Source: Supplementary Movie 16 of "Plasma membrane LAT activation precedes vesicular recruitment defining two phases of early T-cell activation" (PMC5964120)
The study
The authors image Jurkat T cells activated through the T-cell receptor. The signalling adapter LAT is found both at the plasma membrane and in intracellular vesicles, and the authors ask how these two pools relate to microclusters, the small signalling assemblies that form at the activated surface.

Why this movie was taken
To view the activated surface of a spread cell at high spatial and temporal resolution. A Jurkat cell expressing ZAP-70-Apple (green; a kinase marking sites of receptor signalling) and tagged VAMP7 (red; a vesicle protein that partly colocalizes with intracellular LAT) was dropped on a coverslip coated with stimulatory anti-CD3 antibody. The VAMP7 tag is given as emerald in the main text but Halo in the movie legend. Imaging is by TIRF-SIM, which shows only the region next to the coverslip, starting about 5 min after stimulation. Single panel, whole cell. The printed clock runs from 00:00:00 to 00:01:09 (read as 69 s) over 100 frames. Scale bar 2 µm.

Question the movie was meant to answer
How are ZAP-70 and VAMP7 distributed at the activated surface, and how does each signal behave over time?

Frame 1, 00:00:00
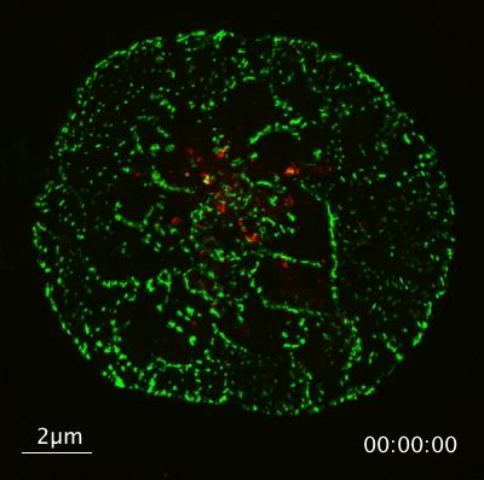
A Jurkat T cell has spread on anti-CD3, which ligates its T-cell receptors much as an antigen-presenting surface would. From other work, Lck phosphorylates the CD3 and zeta tails of engaged receptors, ZAP-70 docks there through its tandem SH2 domains, and active ZAP-70 phosphorylates LAT, which nucleates the downstream adapters and enzymes. ZAP-70 therefore marks receptor microclusters. VAMP7, a vesicle SNARE, marks a compartment that partly overlaps intracellular LAT. The movie can test whether the kinase sites persist while vesicles come and go beneath them, though it does not show LAT itself.

About 5 min after contact, the cell is already spread to a nearly round footprint about 12 µm across. ZAP-70 is concentrated in hundreds of discrete puncta across the contact, so receptor signalling sites are widespread; many line the cell edge, where new contacts probably formed as it spread. Others join into chains and rings bordering ZAP-70-poor patches, perhaps where the membrane arches off the coverslip and receptors are engaged only along the patch margins. VAMP7 is instead confined to a few larger spots and haze near the centre, consistent with vesicles clustered near the centrosome and Golgi. Only a few overlap ZAP-70, and a still frame cannot distinguish docking from chance proximity.

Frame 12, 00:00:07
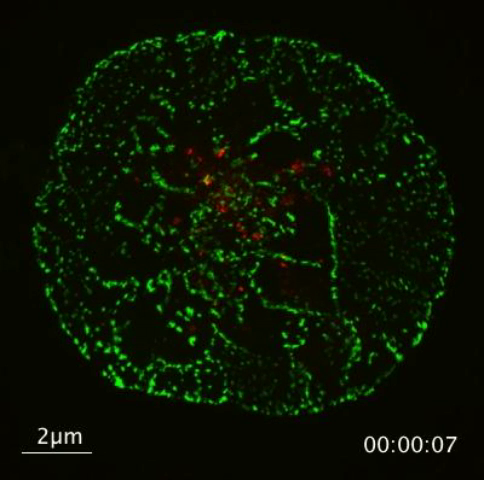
The receptor signalling sites hold still while the vesicle pool beneath them rearranges. Over 7 s almost every ZAP-70 punctum, chain and ring can be matched one to one, and the cell edge does not advance, so spreading has essentially stopped. ZAP-70 molecules may still exchange within a site, but the sites stay put, probably because their receptors are held by immobilized anti-CD3.

VAMP7 compartments behave differently. Right of the central cluster, a bright spot that overlapped ZAP-70 signal shifts about 0.2 µm, dims and loses most of that overlap, while a neighbour farther out becomes more distinct. A small new spot appears below the cluster about halfway through the interval. Such changes fit vesicles jostling or being carried on microtubules, and moving into or out of the thin TIRF layer; fading alone does not show fusion. One VAMP7 spot keeps its ZAP-70 overlap throughout, so some associations outlast chance passage, though docking remains unproven.

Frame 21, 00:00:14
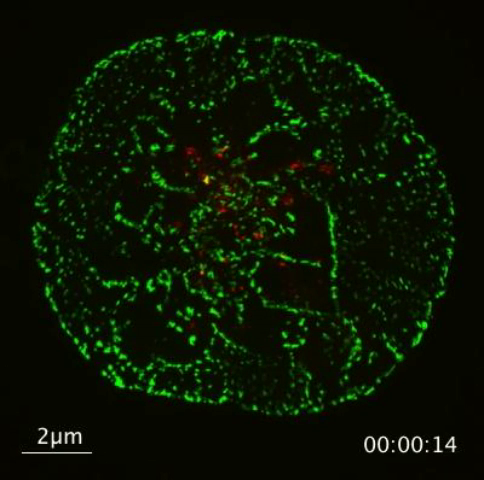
VAMP7 vesicles keep turning over at the contact while the receptor sites stay fixed, so the two pools run on different timescales. The ZAP-70 chains, rings and edge puncta again match almost one to one, and the cell margin holds.

The small VAMP7 vesicle that appeared below the central cluster in the last interval stays nearly in place until about 12 s, then is almost gone by 14 s, a visible stay of roughly 9 s. It probably paused near the membrane and then withdrew or fused; no spreading signal is resolved to favour fusion. As it fades, another VAMP7 spot emerges to its left, on or beside a ZAP-70 site that was already there. That order fits a vesicle arriving at an existing signalling site, though this is a single event.

The long-lived VAMP7 spot at the upper left of the cluster still overlaps ZAP-70 after 14 s, strengthening the case for tethering there, by a microtubule or a membrane dock, though neither is visible.

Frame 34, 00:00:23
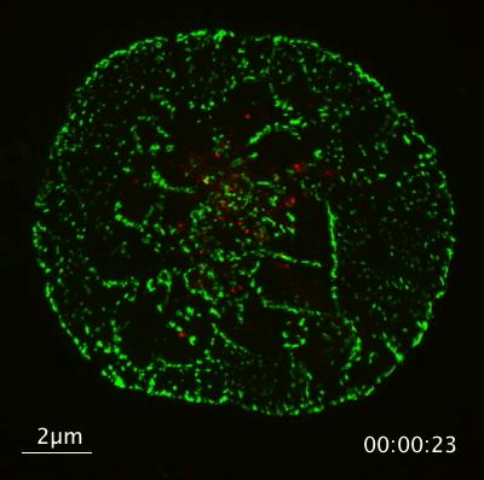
VAMP7 vesicles keep being redistributed, and one moves between receptor sites that were already in place. Below and left of the main cluster, a faint VAMP7 spot near a bright, comma-shaped ZAP-70 site travels about 0.4 µm outward over 9 s, brightening in steps at about 15 s and 20 s, and ends beside a neighbouring pair of ZAP-70 puncta that have not moved. The brightening suggests it sank deeper into the TIRF field. Its average speed, about 0.04 µm/s, is far below typical motor runs elsewhere (near 1 µm/s), so a tethered or hindered vesicle is likelier than a free run; in other work, vesicles slow and linger at microclusters (PMC7870797). It lies next to the kinase sites rather than on them, which does not exclude contact, because LAT assemblies sit adjacent to ZAP-70 domains (PMC6336795).

By 22 s another small VAMP7 spot appears in the ZAP-70-poor patch above the cluster, so vesicles also come near the membrane away from signalling sites. The long-lived overlapping spot loses much of its VAMP7 signal at about 15 s but still coincides with ZAP-70, weakening the tethering case somewhat. Meanwhile the ZAP-70 rim is slowly strengthening, now about 14% above its starting level relative to the interior.

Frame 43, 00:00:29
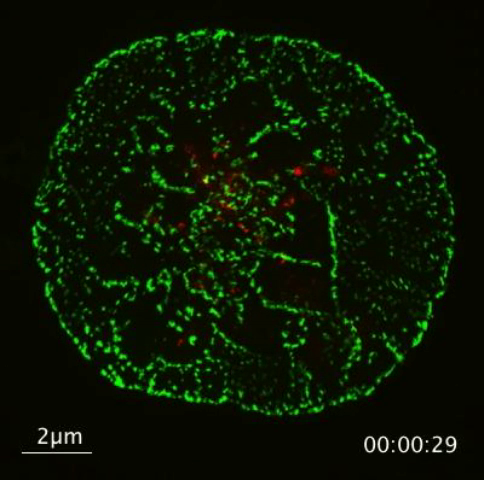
VAMP7 vesicles both leave the contact and arrive at receptor sites that were already there, while the interior ZAP-70 sites keep their places. The strongest change is right of the cluster, where a compartment nearly doubles in brightness between 23 and 29 s with little lateral shift, so it has probably sunk toward the membrane. The vesicle that had brightened below and left of the cluster dims by 25 s, then persists as a faint spot about 0.2 µm closer to the cell edge. Because a compact spot survives, partial withdrawal from the TIRF layer is likelier than complete fusion, though a brief partial fusion cannot be excluded. The vesicle in the ZAP-70-poor patch above the cluster also disappears after about 24 s.

Left of the cluster, VAMP7 signal builds over a short ZAP-70 strand from about 27 s and is distinct beside it by 28–29 s. The strand was there first, so this is a second case fitting vesicle arrival at an existing site. Lower right, a vesicle that had waited just beside the diagonal ZAP-70 strand comes up against it at about 27–29 s.

The long-lived overlapping spot regains some VAMP7 signal, so its earlier dimming was probably axial movement, and tethering regains some support.

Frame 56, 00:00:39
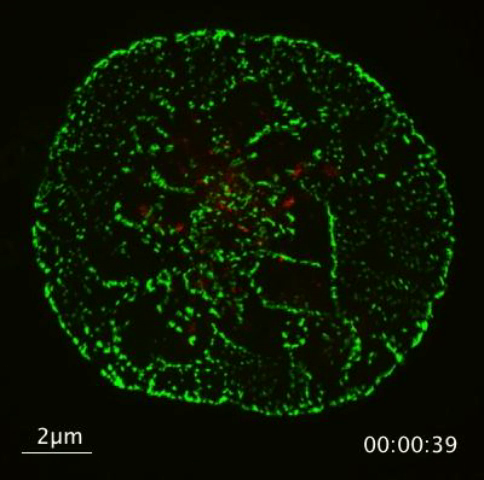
VAMP7 vesicles now let go of receptor sites as well as arriving at them, and the ZAP-70 strands and rings remain in place when they do. Left of the cluster, the VAMP7 signal over the ZAP-70 strand shifts outward at 34–36 s, through an intermediate position, to a compartment about 0.4 µm farther out, leaving the strand intact; one compartment stepping off is the simplest reading. Below it, the outlying vesicle flares to about twice its brightness at 34 s and is gone by 36 s, as a fainter spot reappears about 0.4 µm closer to the centre, where it had first been seen. A return along a microtubule is plausible, but so is exchange of two vesicles in depth, and a fusion event cannot be excluded: the picture refreshes only about every 1.4 s, too slowly to show cargo spreading.

The long-lived overlapping spot loses its clear double label after about 34 s, so any tethering there looks reversible. A small VAMP7 spot along the diagonal ZAP-70 strand stays throughout. Right of the cluster, one compartment stays bright while its upper neighbour dims by half, arguing against photobleaching alone. The ZAP-70 rim keeps strengthening, to about a quarter above its starting level relative to the interior.

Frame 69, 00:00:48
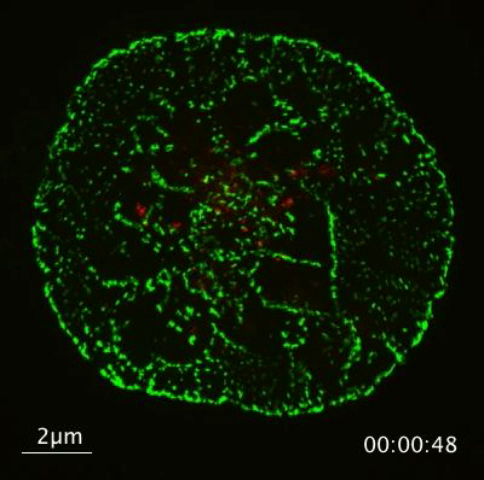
VAMP7 vesicles again approach the membrane beside a standing receptor site, this time mostly by moving in depth. Left of the cluster, the compartment that had replaced the signal over the ZAP-70 strand shifts only about 0.1 µm, yet becomes much brighter and more compact from about 45–46 s. Sinking deeper into the TIRF field is the simplest reading, though several vesicles gathering there could do the same; its slightly lobed outline leaves that open. It lies in the ZAP-70-poor gap next to the strand. By 46 s a small VAMP7 signal also coincides with the strand's lower end, about 0.4 µm away, where ZAP-70 was already present. It could be a separate vesicle or one shed by the compartment; no transfer is resolved.

The vesicle at the diagonal strand nearly fades at 41–43 s, returns by 45 s, and has crept about 0.2 µm along the strand toward the cell centre by 48 s. Its contact therefore varies in depth but follows the line of receptor sites, as if the vesicle were loosely held there or on a microtubule running alongside. Interior ZAP-70 chains stay matched, with no sign that vesicle arrival builds or dissolves them, while the rim goes on gaining ZAP-70.

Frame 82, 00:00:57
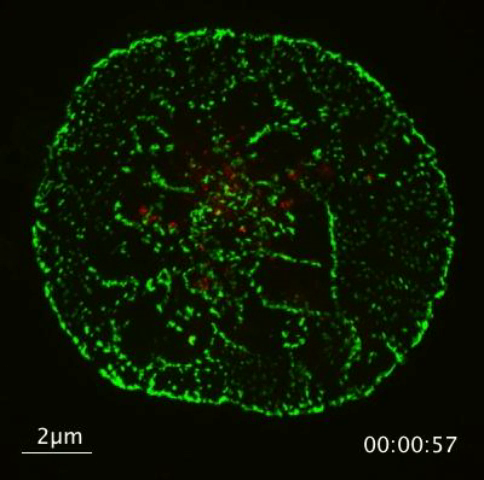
A VAMP7 vesicle reaches a standing receptor site below the cluster. Faint signal that had lain just above the bright, comma-shaped ZAP-70 site shifts about 0.2 µm onto its upper end by 51 s, coincides with it until about 53 s, and fades by 56–57 s; the paper's close-up of this area (Supplementary Movie 18) tracks it as one moving vesicle. The site itself does not change, so a visit need not alter its ZAP-70 content.

Left of the cluster, the bright compartment dims and loosens from about 51 s, and by 54–57 s two spots are distinct about 0.4 µm apart, one still in the ZAP-70-poor gap and the other near the lower end of the ZAP-70 strand. This supports several clustered vesicles, although fission or a second vesicle sinking into the TIRF layer would look similar.

The vesicle creeping along the diagonal strand brightens at 53 s, having covered about 0.4 µm since 28 s, then drops to a weak remnant by 56 s; a spot just above that strand fades over the same period. VAMP7 signal meanwhile strengthens inside a ZAP-70 ring farther below. Simultaneous gains and losses point to continuing exchange near the membrane rather than uniform bleaching. The ZAP-70 rim is now about 40% above its starting level relative to the interior.

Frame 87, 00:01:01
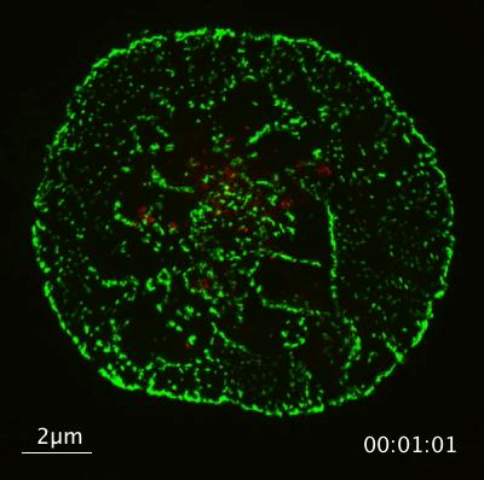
VAMP7 vesicles keep exchanging in and out of the membrane-adjacent layer while the interior ZAP-70 sites hold. At the comma-shaped ZAP-70 site below the cluster, no VAMP7 remains on the upper end, and at about 60 s a compact VAMP7 spot appears beside its opposite, lower end, roughly 0.3 µm from the earlier overlap. The visiting vesicle probably slipped around the site out of view, though a second vesicle would look the same.

Right of the cluster, a compartment that was faint and diffuse becomes brighter and more compact from about 58 s with hardly any lateral shift, so it has probably sunk toward the membrane. It sits in a ZAP-70-poor area, so this approach needs no kinase site beneath it. Its neighbour nearer the centre fades over the same 4 s, leaving weak signal about 0.3 µm away. An isolated VAMP7 spot farther right, beside ZAP-70 puncta, is also lost by about 59–60 s.

The double-labelled vesicle below the cluster's centre loses much of its VAMP7 signal, so that overlap was brief too. Left of the cluster, the two separated spots stay adjacent but less cleanly resolved, favouring a loose vesicle group over completed fission. None of these losses shows a resolved spreading signal that would identify fusion.

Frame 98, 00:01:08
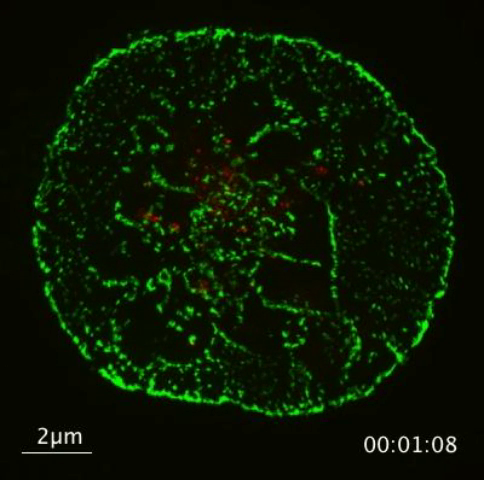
VAMP7 vesicles go on shifting near the membrane while the interior ZAP-70 sites keep their positions. The vesicle beside the lower end of the comma-shaped ZAP-70 site stays until about 64 s, then moves about 0.1–0.2 µm onto that end and coincides with ZAP-70 at 66–68 s. VAMP7 has thus lain on or within about 0.3 µm of this site for most of the last 17 s, which fits repeated short contacts with one microcluster.

Left of the cluster, the outer of the two neighbouring VAMP7 spots weakens and the pair becomes one elongated patch by 67–68 s, brightest beside the lower end of the ZAP-70 strand. This favours a loose vesicle group over completed fission, though membrane fusion between them cannot be excluded. Above the cluster, a small VAMP7 spot sharpens beside existing ZAP-70 puncta from about 62 s and stays through 68 s. Right of the cluster, the compartment in the ZAP-70-poor area shrinks but keeps a bright core, while an isolated spot appears farther right by 67 s, near where one was lost earlier; return and replacement look alike.

Over 68 s, interior receptor sites outlast most vesicle visits. The ZAP-70 rim, nearly half again as strong relative to the interior as at the start, shows that receptor engagement or membrane contact at the edge is still changing.

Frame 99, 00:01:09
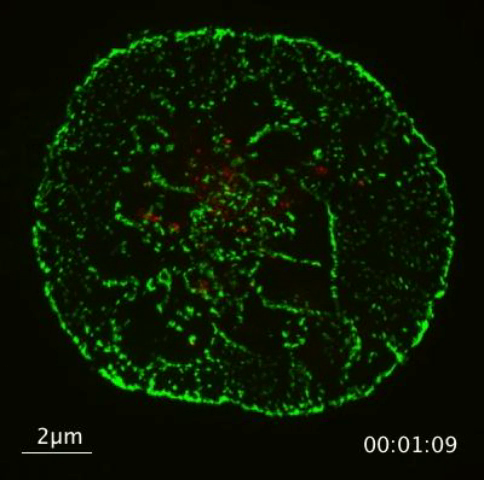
Nothing new is recorded in this last step, because the picture repeats the previous image although the clock advances. The unchanged ZAP-70 strands and VAMP7 spots therefore say nothing about whether vesicles are paused, tethered or moving at this moment.

The movie ends with receptor sites standing across the whole contact, a ZAP-70 rim that has become brighter and more continuous, and VAMP7 still concentrated near the centre, its vesicles turning over mostly within seconds to tens of seconds. One VAMP7 signal remains on the lower end of the comma-shaped receptor site. Whether such visits deliver LAT cannot be judged here, because LAT is not labelled.

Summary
Immobilized anti-CD3 engages T-cell receptors. From other work, ZAP-70 docks on their phosphorylated tails and phosphorylates LAT. At 0 s, about 5 min after stimulation, the Jurkat cell is already spread to about 12 µm, with hundreds of ZAP-70 sites in puncta, strands and rings. Most interior sites keep their places through 69 s (about 80% of puncta can be re-matched at the end), probably because their receptors are held by fixed antibody. The rim is not static: its ZAP-70 signal rises steadily, by nearly half relative to the interior, and becomes more continuous.

VAMP7 compartments stay mostly central, and many visible visits last seconds to tens of seconds. One vesicle travels about 0.4 µm between ZAP-70 sites at 14–23 s and moves farther out by 29 s, then flares at 34 s and vanishes. Another creeps about 0.4 µm along a diagonal ZAP-70 strand between 28 and 53 s. At a comma-shaped ZAP-70 site, VAMP7 touches one end at 51–53 s, reappears beside the other at 60–64 s and lies on it at 66–68 s. Left of the cluster, VAMP7 builds over a strand at 27–29 s, steps off at 34–36 s, brightens at 45–48 s and ends as an elongated patch. Movement in depth probably explains many changes; fusion is not resolved.

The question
The movie answers the descriptive question clearly for this one cell. ZAP-70 spans the contact in largely stationary sites, whereas VAMP7 occupies fewer, mainly central compartments that move along and between those sites, appear and disappear. VAMP7 also approaches in ZAP-70-poor areas (58–61 s), and strands remain when VAMP7 leaves. Bright VAMP7 signal declines overall, though it partly recovers near 29 s, so bleaching alone does not explain it.

It answers only partly how the two pools relate. About a quarter of bright VAMP7 spots overlap ZAP-70, roughly twice the overlap after displacing the positions, but weak VAMP7 signal follows the ZAP-70 pattern everywhere, probably bleed-through, so this is suggestive only. Lying beside ZAP-70 may still be functional contact, because LAT domains sit adjacent to ZAP-70 domains (PMC6336795). The picture refreshes about every 1.4 s, too slowly to separate fusion from withdrawal. LAT is unlabelled, so its delivery is untested.

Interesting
1. ZAP-70 consolidates along the rim throughout, while the edge advances typically less than 0.1 µm. This could be new receptor engagement, or membrane folding or flattening at the edge. I am confident of the change, not its cause. A membrane marker with a ZAP-70 SH2 mutant or Lck inhibition would separate these.

2. Long ZAP-70 strands border ZAP-70-poor patches throughout, and VAMP7 can still appear inside some patches. The patches may be arched membrane, or adherent membrane with few engaged receptors. Persistence is clear; cause is uncertain. Interference reflection or variable-angle TIRF with a membrane dye would map the gap, and actin imaging would test for support along the strands.

3. Some VAMP7 vesicles follow receptor sites slowly, along the diagonal strand (28–53 s) and around the comma-shaped site (51–68 s). In other work, vesicles slow and linger at microclusters (PMC7870797). Tethering, crowding or a nearby microtubule could each explain it; I am moderately confident of the paths. Fast three-dimensional tracking with microtubules, acute nocodazole and a pH-sensitive VAMP7 tag would test tethering and fusion, with randomized ZAP-70 positions as a chance control.

